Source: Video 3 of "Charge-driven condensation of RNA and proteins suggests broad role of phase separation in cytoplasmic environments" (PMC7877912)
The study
The authors combine coarse-grained simulations, theory, microscopy and spectroscopy to ask how negatively charged RNA and common globular proteins of differing size and charge behave when mixed at high concentration. This is a purified in vitro system; there are no cells.

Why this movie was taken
It follows one of the tested mixtures over time, 0.45 mM J345 RNA (a compact 47-nucleotide ribozyme RNA) with 0.35 mM trypsin, a positively charged protein. Left panel: confocal fluorescence of Cy3-labelled RNA (red); only about 1 in 56 RNA molecules carries the dye, and trypsin is not labelled. Right panel: the corresponding bright-field image (grey). 100x magnification. Playback is accelerated 25x, so the movie covers about 100 s of real time. No clock or scale bar is visible in the supplied frames. The caption mentions two representative examples, but the supplied frames show one fluorescence/bright-field pair; it is unsure whether the other example is in a companion video.

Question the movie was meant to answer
How do the RNA-containing bodies in this mixture behave over time, and what does that indicate about their physical state?

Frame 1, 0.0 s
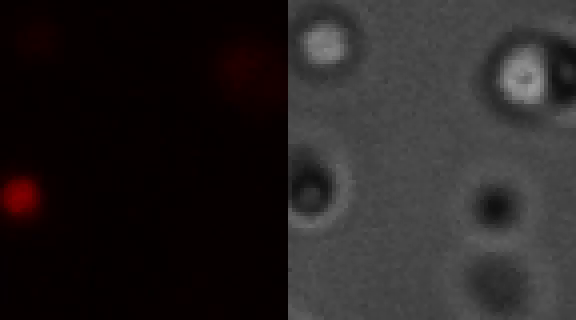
The J345 RNA and trypsin have already demixed into separate micron-scale bodies suspended in a dilute phase. J345's phosphate backbone carries dense negative charge, while trypsin is a folded globular protein with net positive charge. In other mixtures of this kind, such opposite charges attract, each molecule bridges several partners, and releasing bound counterions helps pay the entropic cost of condensing. The products can be liquid droplets, gels or solid aggregates, and the movie probes which of these forms here.

The bodies have smooth, round outlines in bright field, as expected if interfacial tension has rounded a fluid; a branched precipitate would look ragged. Roundness alone cannot rule out a droplet that has since hardened, so the real test is whether touching bodies merge and relax back to spheres. One close pair, near the upper right edge, could supply it, although the two may only overlap at different depths.

Cy3-RNA is concentrated in one body at the left edge and faint in the two upper ones, against an almost dark surrounding solution, so RNA partitions into at least these bodies. The two lower right bodies show no clear Cy3. They probably lie outside the confocal plane, as their varied bright-field contrast suggests, rather than lacking RNA.

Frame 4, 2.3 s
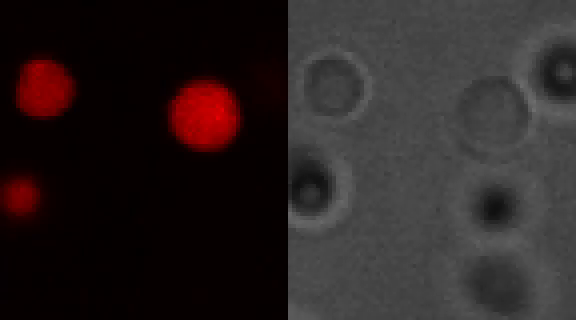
The two upper bodies are suspended freely and wander through the dilute phase, while the left-edge body, its dark neighbour at upper right and the lower right pair stay put, probably because they have settled on the glass. The two movers shift separately and one reverses direction, which suits Brownian motion better than bulk flow.

Their Cy3-RNA signal rises because they cross the confocal plane, not because they recruit RNA: the larger one brightens, fades and brightens again within about 2 s, as its bright-field contrast changes too. In focus, both are nearly circular and filled fairly evenly with RNA, so J345 is distributed throughout, with no visible rim or core.

The larger body has moved off its dark neighbour without merging or visibly deforming, so the earlier overlap was probably at different depths and was no test of fusion. Fluidity is still unproven. The lower right bodies still show no clear Cy3, so their RNA content stays open.

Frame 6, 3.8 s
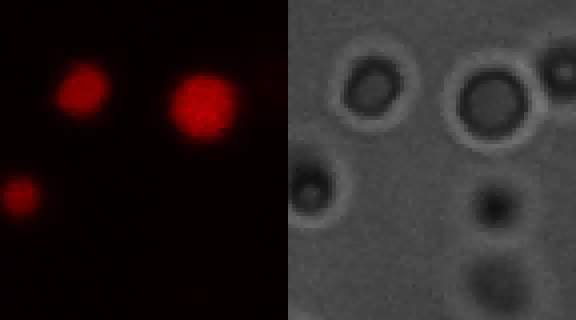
The two suspended bodies are still wandering separately through the dilute phase. The smaller steps away, toward the edge of the view, then back, while shifting steadily sideways toward the larger; the larger makes a shorter excursion and the settled bodies hold still. This supports thermal motion over shared flow. The distance between their centres has narrowed by about a quarter, but they have not touched, and one approach by random walk is not evidence of attraction.

Both leave best focus together, with softer, slightly smaller Cy3-RNA discs and stronger dark rims in bright field. The confocal plane is probably cutting them away from the equator, so this is not RNA loss.

The smaller body looks slightly oblique in both channels at the last time point. Movement during the scan would skew a sphere this way, so I would not call it deformation. The larger body still has not merged with its dark neighbour, and fluidity remains untested.

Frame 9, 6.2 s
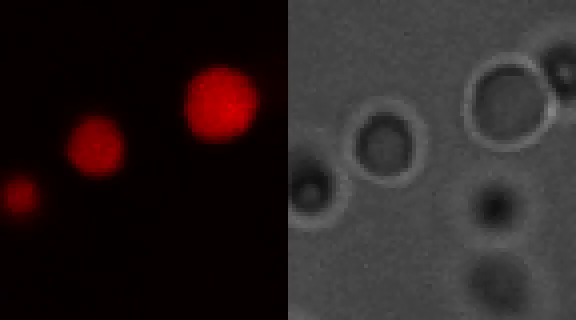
The two suspended bodies keep diffusing through the dilute phase without exchanging visible material or merging. The smaller makes most of the net movement, down toward the settled left-edge body, while the larger swings back to its dark neighbour. Both step sideways in the same sense three times, so a shared drift or stage jitter may add to the thermal motion, although the settled bodies hold still, which argues against jitter. The gap between the two movers has widened again, so the earlier approach was not sustained attraction.

The smaller body becomes nearly round again within one frame and stays so, supporting scan skew over deformation. Its Cy3-RNA disc shrinks a little, then recovers, and the larger body's disc broadens with a thinner bright-field rim, as expected when the plane returns toward their equators.

The larger body's outline now meets its dark neighbour, yet no neck forms and its edge stays circular. The neighbour shows only a very faint Cy3 haze, as expected for an RNA-containing body far from the confocal plane, so they probably still lie at different depths and this does not count against fluidity.

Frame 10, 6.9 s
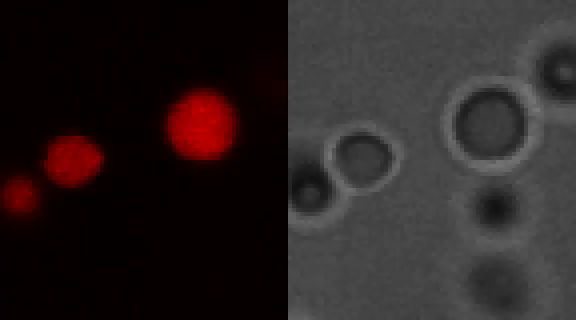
The two suspended bodies step through the dilute phase in the same direction. Both move down and toward the left-edge body by similar amounts, so their spacing hardly changes, while the settled bodies stay put. A gentle shared flow could carry them, but one matching step between two random walkers can also arise by chance. Stage movement would have shifted every body.

The larger body separates cleanly from its dark neighbour, with no bridge and a round outline, which again fits passing at a different depth.

The step brings the smaller body right beside the left-edge body, their bright-field halos meeting while a narrow dark gap still separates their Cy3-RNA discs. Both contain J345 in this plane, making this the best candidate yet for a fusion test. The left-edge body's disc is smaller than its bright-field outline, though, so its centre probably lies at another height. The smaller body's slight elongation could again be scan skew, and fluidity remains untested.

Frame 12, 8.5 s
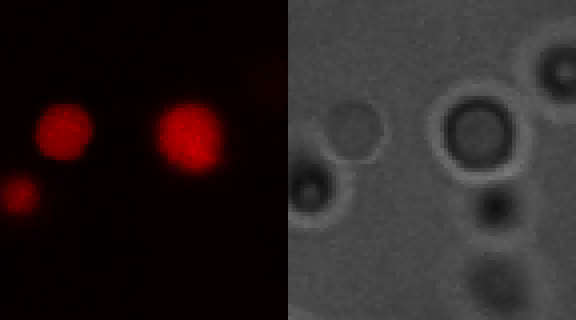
The smaller body diffuses back away from the left-edge body, so the candidate fusion test ends without a merger. The two part with no bridge or lasting distortion, and the smaller is round again by 8.5 s. Because a gap of dilute phase separated their Cy3-RNA discs, they probably never touched, so this says little about whether the bodies are fluid or solid.

The larger body meanwhile moves the opposite way vertically, down toward the upper body of the lower right pair. Both movers still shift sideways in the same sense, but this divergence is not what a shared flow would give; thermal motion explains it better.

The smaller body nearly vanishes in bright field while its Cy3-RNA disc keeps its size, so it has probably moved close to bright-field focus rather than dissolved. The larger body's Cy3 disc bulges toward the lower right, but its bright-field outline stays round, so motion during scanning is likelier than deformation.

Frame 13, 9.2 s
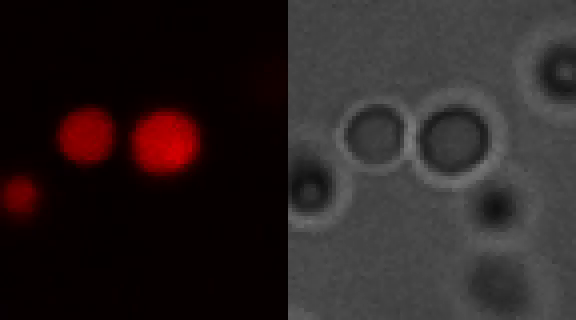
The two suspended bodies diffuse toward each other through the dilute phase, the smaller moving right and the larger left by similar distances. Shared flow cannot produce opposite motion like this, so independent thermal steps are the simplest explanation. Attraction is possible, but earlier approaches reversed, and one more is not enough to show it.

Their bright-field halos now meet, while a strip of dilute phase, about a quarter of the smaller body's diameter, still separates their Cy3-RNA discs. Both contain J345 and show similar dark rims and full discs, so they probably lie at nearly the same height. That makes this pair a better fusion candidate than the smaller body and the left-edge body were. With no contact or neck yet, fluidity is still untested.

The larger body's bulge has gone, supporting scan skew over deformation. The smaller body's bright-field rim returns with its Cy3 disc unchanged, confirming a focus shift rather than dissolution.

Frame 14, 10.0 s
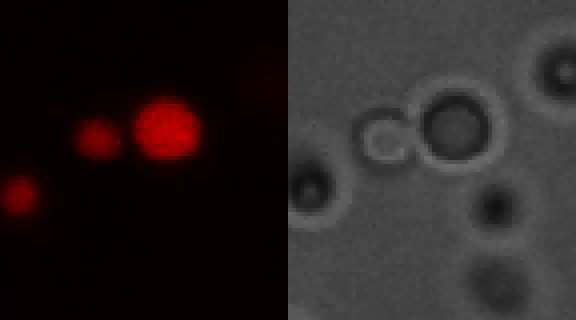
The smaller body diffuses out of the focal plane while closing sideways on the larger one, so the pair draws nearer in projection but not necessarily in three dimensions. Its Cy3-RNA disc shrinks and dims as its bright-field contrast reverses, the dark rim now enclosing a bright ring. Together these fit a section away from its equator after an axial step, not RNA loss or a change of internal structure. The settled bodies do not show this pattern, so it has probably crossed to the opposite side of focus, away from the glass if they rest there.

The larger body shifts mostly upward and keeps its full, evenly filled RNA disc and round outline. The two therefore no longer share a height, which weakens my case for them as a fusion pair. Their bright-field outlines nearly meet, but dilute phase still separates their Cy3 discs, with no neck. Fluidity remains untested.

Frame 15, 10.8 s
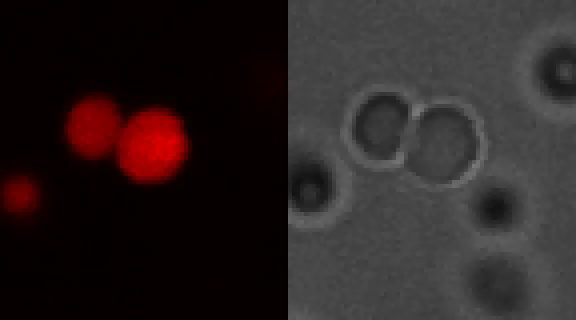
The two suspended bodies have now come together, and this is the first credible contact in the movie. The smaller body has diffused back into the focal plane, its Cy3-RNA disc wider and its dark bright-field rim restored, while the larger has moved down and toward it. Both are sectioned broadly at nearly the same height, which restores the fusion pair I had downgraded at 10.0 s.

The strip of dilute phase between them has shrunk to a thin, dim seam, and sharp notches remain on either side. No neck has formed, so they have probably just touched or are still separated by a thin film of solution that must drain before the condensed phases can join. The smaller body looks flattened toward its partner, which could be early contact deformation or scan skew.

The smaller disc stays dimmer, and the larger is brightest on its far side, so no RNA exchange can be inferred. Whether they merge and round up will be the direct test of fluidity.

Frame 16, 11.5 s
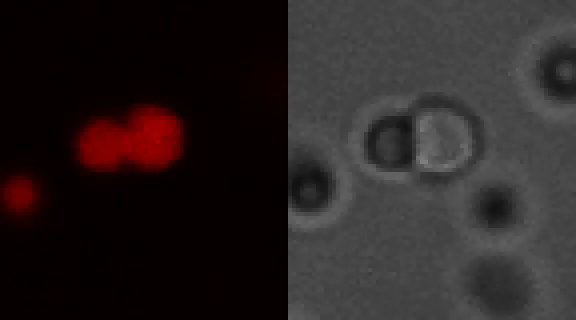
The two suspended bodies now overlap in projection and look joined, but a tilted contact explains this at least as well as the start of coalescence. The dim seam has been replaced by continuous Cy3-RNA signal about four-fifths as wide as the smaller body, with shallow notches on either side. If this were a true neck, the film of dilute phase would have drained, and interfacial tension should now widen the bridge.

The pair has also turned. The larger body has moved up and the smaller down, and their centres are about a fifth closer in projection. Bright field shows the larger with a bright interior and the smaller still dark-rimmed, so they probably sit at different heights. Tilting would shorten the projected distance and blur the gap, while off-equator sectioning would explain their smaller discs and the larger body's dimming. Bright field shows a straight boundary between them rather than one shared outline.

Both lobes remain distinct, so RNA mixing cannot be judged. A bridge that persists and widens would settle it.

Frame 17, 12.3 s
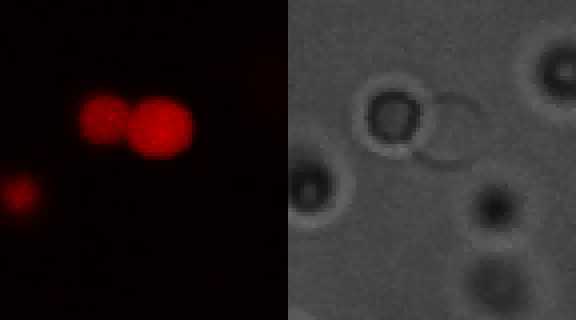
The two bodies remain distinct, so they are in contact or nearly so but have not visibly coalesced. A fluid neck should widen and draw the centres together. Instead, the centres have moved back apart by about 14% in projection, the notches deepen, and both Cy3-RNA discs are rounder, with a step in brightness where they meet. Tilted overlap, or motion during the scan, probably explains the earlier bridge.

The smaller body has swung upward past its partner, and the larger has moved less in the same direction. This could be a loosely adhering pair turning together or two neighbours diffusing separately. In bright field the smaller shows a complete round outline, and the straight boundary has gone. The larger almost vanishes while its RNA disc stays full and bright, so it has probably come near bright-field focus.

A thin film of dilute phase could still keep them apart. Slow fusion also remains possible, so this does not show that they are solid.

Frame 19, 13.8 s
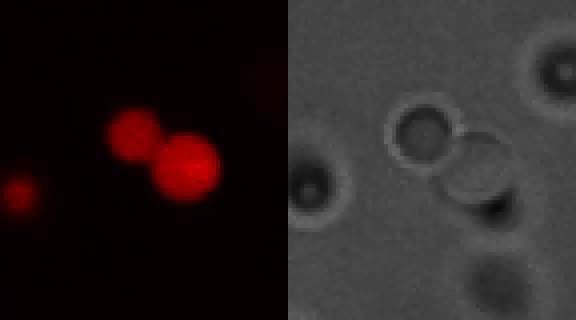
The two suspended bodies now move through the dilute phase as a doublet, which favours adhesion over the separate diffusion I left open at 12.3 s. Both travel down and away from the left-edge body, while the line joining them turns clockwise in successive steps. Their centres stay roughly one combined radius sum apart, as expected for two spheres in contact.

They have not coalesced. Both are near focus at 13.1 s, with round bright-field outlines meeting at the junction. The narrow Cy3-RNA waist does not widen, and the smaller disc remains dimmer, so no RNA mixing is evident. About 3 s have passed since apparent contact. A trapped film of dilute phase, like-charged surfaces or high viscosity could each delay fusion, so a solid state is not proven.

The larger body now overlaps the upper body of the lower right pair, hiding part of its dark profile. That body still shows no Cy3 and the larger stays circular, so they probably lie at different heights.

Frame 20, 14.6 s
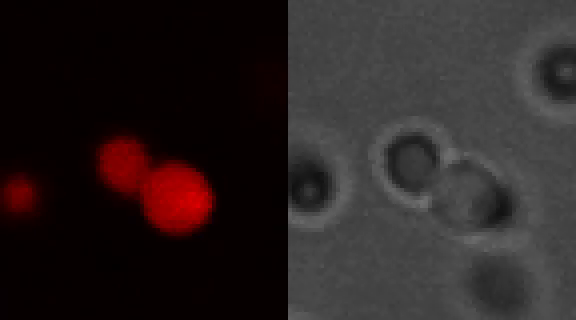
The two suspended bodies travel through the dilute phase as a unit. Both move down by nearly the same distance and slightly toward the left-edge body, while the line joining them barely turns and the settled bodies stay put. Local flow could carry both, but with the contact-like spacing kept, this adds to the case for an adhering doublet.

They have still not coalesced almost 4 s after apparent contact. Their centres do not draw together, the Cy3-RNA waist stays narrow and notched, and the smaller disc stays dimmer. If the condensed phases are joined at all, material is not yet flowing through the bridge fast enough to show. A trapped solvent film or slow, viscous relaxation remains as plausible as a solid state.

The larger body now covers more of the upper body of the lower right pair, leaving a dark crescent. That crescent carries no clear Cy3 and the larger's RNA disc keeps a round edge, so they still probably overlap at different heights rather than merge.

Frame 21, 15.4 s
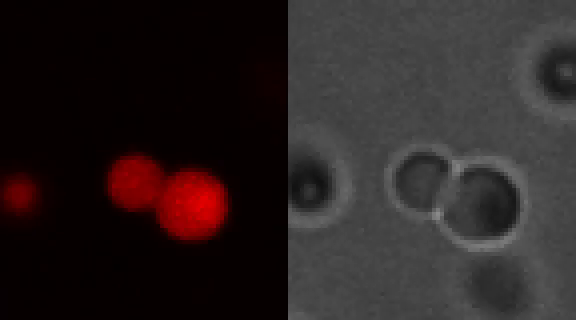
The two suspended bodies still move through the dilute phase as a contacting doublet, and the line joining them now turns counterclockwise, opposite to the turn at 13.8 s. Both move down and away from the left-edge body, the smaller travelling further down. A reversing turn suits rotational Brownian motion of an adhering pair.

The contact itself is clearer. Both are near focus, and bright field shows the smaller body's round outline cut off at a nearly straight boundary between two sharp notches. Their centres stay one combined radius apart, so they touch without measurable flattening or approach. The boundary persists and the Cy3-RNA discs keep their unequal brightness, so coalescence has not visibly advanced.

The larger body has moved on top of the upper body of the lower right pair, which shows as a dark patch inside a still-circular outline. This strongly supports different heights. The larger's RNA disc is brightest on the side away from its partner, but it already was at 10.8 and 13.1 s, before this overlap, so the brighter side is no evidence of RNA in the body below.

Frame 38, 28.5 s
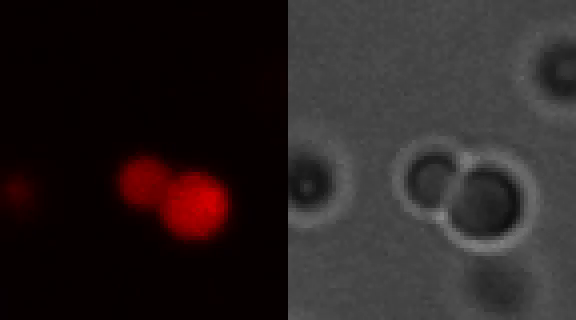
The doublet stops wandering almost at once, at about 16 s, just as the larger body comes to lie over the upper settled body of the lower right pair. It had moved visibly in every earlier frame and now shifts only slightly in 13 s, so capture by that body is likelier than chance settling on bare glass.

The smaller body creeps toward the larger, which barely moves, and by 28.5 s their centres are about 10% closer in projection. Both channels show this, so slow flow through the contact is possible, but gradual tilting of the pair would look the same. The waist remains notched, bright field keeps a straight boundary, and the smaller Cy3-RNA disc stays dimmer. About 18 s after apparent contact, coalescence is at best very slow, from a blocked interface, high viscosity or a gel-like state.

The left-edge body's Cy3 fades almost away while its bright-field profile persists. With the smaller disc shrinking and halos widening, this suggests focal drift, not RNA loss. The dark patch within the larger body also fades, although the other settled bodies hold their contrast much better. Spreading of the larger body over the one beneath, or slow merging with it, could do this, but the overlying body also changes the view.

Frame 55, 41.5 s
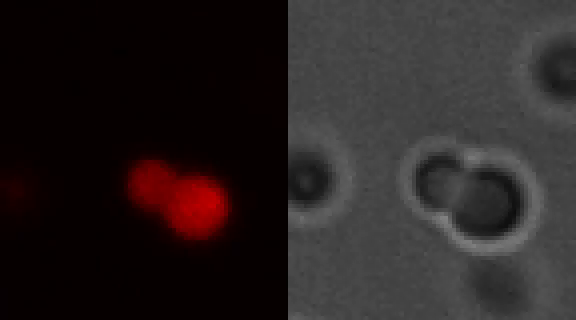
The two bodies in the doublet keep drawing together, which now makes slow coalescence more likely than at 28.5 s, though it is still not proven. The smaller creeps gradually toward the nearly stationary larger one, bringing their centres about another 14% closer in projection. A sustained approach in one direction fits interfacial tension slowly pulling two viscous, connected condensates together better than random rocking of a rigid pair. Steady settling that tilts the pair could still mimic it. A free pair should both move toward a common centre, so the larger is probably held by the body or glass beneath it.

The contact changes too. In bright field the smaller body's dark rim opens toward its partner and the boundary becomes a fainter grey seam, while the outer notches look shallower. The Cy3-RNA waist widens from about three-quarters to nearly nine-tenths of the smaller lobe's width.

Two lobes remain about 30 s after apparent contact, and the smaller is still dimmer, so RNA mixing is not demonstrated. If this is fusion, relaxation is slow, probably from high viscosity or viscoelasticity. The left-edge body's Cy3 fades further while its bright-field profile persists, so continued focal drift or bleaching is likelier than RNA release.

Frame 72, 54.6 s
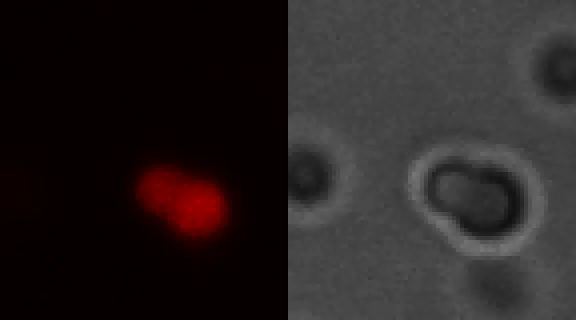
The two bodies are now coalescing, so the J345-trypsin phase in this pair behaves as a slow, viscous or viscoelastic liquid rather than a rigid solid. The bright-field seam fades away, and by 54.6 s one continuous dark rim encloses a shared interior. Tilted spheres would probably still show overlapping outlines, so my tilt alternative is now much weaker.

The neck widens in the Cy3-RNA channel too. The notches become shallow, and the smaller lobe moves a further 20% or so closer to the nearly stationary larger one, shortening the whole body. Interfacial tension is probably drawing condensed material into the concave neck to reduce surface area, while transient RNA-protein contacts must break and re-form, resisting the flow.

About 44 s after apparent contact the body is still pear-shaped, so relaxation is incomplete. The lobes' Cy3 brightness becomes less unequal, mainly because the larger dims; bleaching or focal drift could cause this, so RNA mixing remains unproven.

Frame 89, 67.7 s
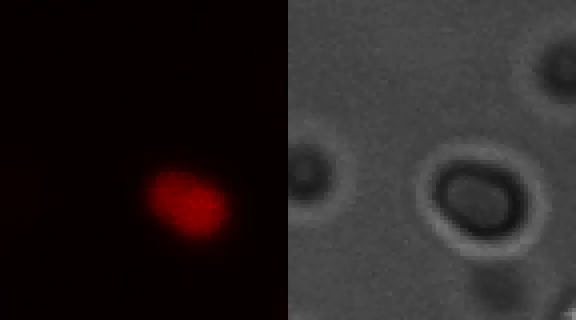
The merged J345-trypsin body is relaxing toward a sphere, which strengthens the reading of a slow liquid or viscoelastic fluid. The remaining shallow notches fill in between about 59 and 65 s, and by 67.7 s one smooth, convex oval remains, about a third longer than wide in bright field. The former smaller end retracts while the opposite end barely moves. Interfacial tension is probably pulling condensed material inward to reduce surface area, against resistance from RNA-protein contacts that must keep rearranging. A free body would draw in from both ends, so the larger end is probably anchored, which may add to the delay.

The Cy3-RNA step between the former lobes has almost gone. RNA mixing could even it out, but the larger end also dims, so bleaching, focus or a more level body remain alternatives.

The settled body beneath leaves no visible trace inside the oval, so vertical merging cannot be ruled out. A small suspended body skirts the merged one between about 57 and 60 s without a step in its shape. A small body, probably the same one, then crosses the confocal plane near the lower right at 63.8 s and carries Cy3, so J345 is also in small bodies that have not fused.

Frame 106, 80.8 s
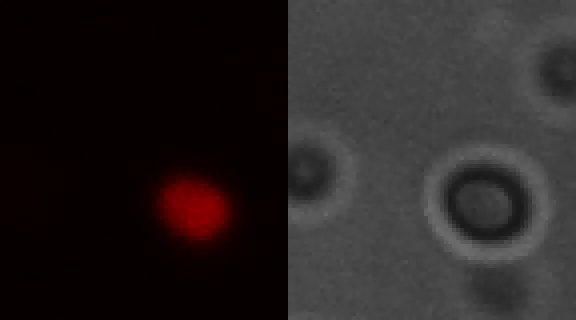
The merged J345-trypsin body continues to round up, which extends the case for a slow liquid and weakens that for a gel arrested partway through fusion. An arrested body would have kept the oval it had at 67.7 s. Instead, the former smaller end retracts gradually, the flatter flanks become curved, and by 80.8 s the oval is only about 17% longer than wide in bright field and 25% in Cy3, along the same axis. Rounding is slow about 70 s after apparent contact. Interfacial tension drives it less strongly as curvature evens out, while rearranging RNA-protein contacts probably resist it; drag from the glass or the body beneath could add to the delay.

The long axis keeps its direction in projection, so simple in-plane turning does not explain the shortening, though some vertical tilt could contribute.

Cy3-RNA now fills the body with no clear step between the former lobes. This is compatible with mixing, but the pre-fusion difference may have been focal, so RNA exchange remains unproven. A separate small body with strong Cy3 drifts in near the lower right at about 69 s and leaves again within a second or two without reaching the merged one. The settled bodies hold their positions.

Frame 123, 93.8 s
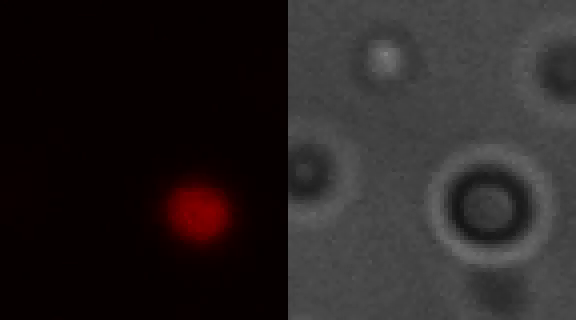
The merged J345-trypsin body has almost finished relaxing to a sphere, so the pair has gone from two lobes to one round body, the behaviour expected of a slow liquid. In bright field its outline is close to circular by about 90 s, roughly 80 s after apparent contact, with about 10% excess length left. The excess in Cy3 halves over this interval, as expected when interfacial tension has ever less surplus surface to remove. A viscoelastic fluid whose RNA-protein contacts rearrange over tens of seconds would fit equally well, but a permanently crosslinked gel would not.

The Cy3-RNA disc shortens by about 11% along its former long axis, hardly changes in width and dims slightly. In bright field the body shortens and widens while its area holds, so true rounding accounts for part of this, and focal drift with some bleaching explains the lost Cy3 area better than RNA loss. Defocus may slightly exaggerate the final roundness.

A small bright body, or several in turn, wanders through the dilute phase without detectable Cy3, probably out of the confocal plane. It passes close to the merged body without visibly joining it.

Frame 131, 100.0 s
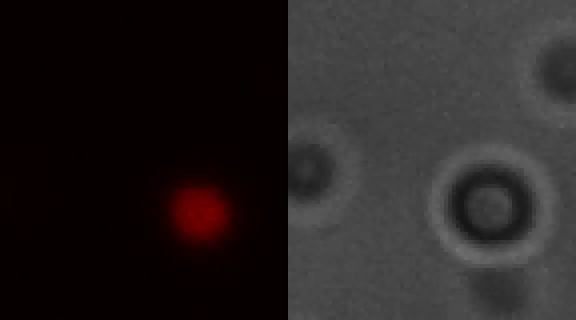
The merged J345-trypsin body is nearly round, with its length within about 5-10% of its width, and is changing little now, as expected once interfacial tension has almost no excess surface left to remove. Its Cy3-RNA disc narrows and dims a little further while the bright-field size holds, so focal drift with bleaching remains likelier than RNA loss.

The body has come to rest almost exactly over the settled body that the larger partner landed on, beyond where the larger partner's own centre lay before fusion. A free pair would relax about its common centre, between the two lobes, so this body was probably held by, and may have merged with, the one beneath.

The small body wandering through the dilute phase also contains J345. A faint Cy3 spot matches its position at 94.6 s and is clearest at 96.2 s, when its bright-field contrast is weakest, so it probably crosses the confocal plane near focus. It passes the left-edge body and leaves the field by 99.2 s. The left-edge body does not change, so this is not fusion.

Overall, this one complete coalescence, over roughly 80 s, indicates a slow viscous or viscoelastic liquid. RNA exchange between the partners remains unproven.

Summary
Negatively charged J345 RNA and positively charged trypsin have already demixed at 0 s into round, RNA-rich bodies in a dilute phase, probably held by many weak, exchangeable electrostatic contacts. Two suspended bodies diffuse through the dilute phase and repeatedly approach and part until about 10 s, while their neighbours stay put, probably on the glass.

They first appear to touch at 10.8 s. Both outlines remain distinct at 12.3 s, and the pair then wanders as an adhering doublet until 15.4 s, when the larger body lands over a settled one and motion almost stops. The smaller then creeps in: the centres are about 10% closer at 28.5 s and 22% closer at 41.5 s. The boundary is a faint seam at 41.5 s and has gone by 54.6 s, when one rim encloses a pear-shaped body. Interfacial tension then probably drives relaxation through an oval at 67.7 s to a nearly circular body by about 90 s, still rounding slightly to 100 s. Rearranging RNA-protein contacts probably set this slow pace, perhaps with drag from the anchor. Changes in Cy3 mostly reflect focus and bleaching.

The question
The RNA-containing bodies diffuse, adhere, coalesce and relax into one round body, so they behave as slow viscous or viscoelastic liquid droplets. A rigid aggregate or permanently crosslinked gel should have kept its two lobes. The key evidence is separate bodies at 8.5 s, distinct lobes at 12.3 s, a fading boundary at 41.5 s, one enclosed interior at 54.6 s, an oval at 67.7 s and a round body at 100 s.

The movie answers clearly for this pair, but only partly for the mixture: it shows one fusion, probably anchored from below, has no scale bar for estimating viscosity relative to interfacial tension, and does not demonstrate RNA exchange. The companion example of the same mixture also ends with two joined bodies becoming one round body, which supports the same reading.

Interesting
1. Contact does not lead promptly to visible fusion. A draining solvent film, surface charge or high viscosity could cause the delay. I am fairly sure of the delay, but unsure of its cause. Many fusions, recorded quickly at varied salt or RNA:trypsin ratios and held with optical tweezers, could separate these.

2. The doublet stops within about a second of landing over a settled body, whose dark profile then fades, and the merged body ends centred almost over it rather than on the pair's common centre. I am fairly sure the larger body was anchored; a three-body merger that adds volume is a guess. Anchoring also means the fusion time is not that of a free pair. Calibrated z-stacks and passivated glass would test both.

3. Cy3-RNA fills the bodies fairly evenly in focus, without a visible core or shell, and the brightness step between lobes disappears. J345 may be uniformly dispersed and mix after fusion. I am moderately sure of uniformity at this resolution, but not of mixing. Fusing droplets containing differently labelled RNA, with labelled trypsin and FRAP, would test this.

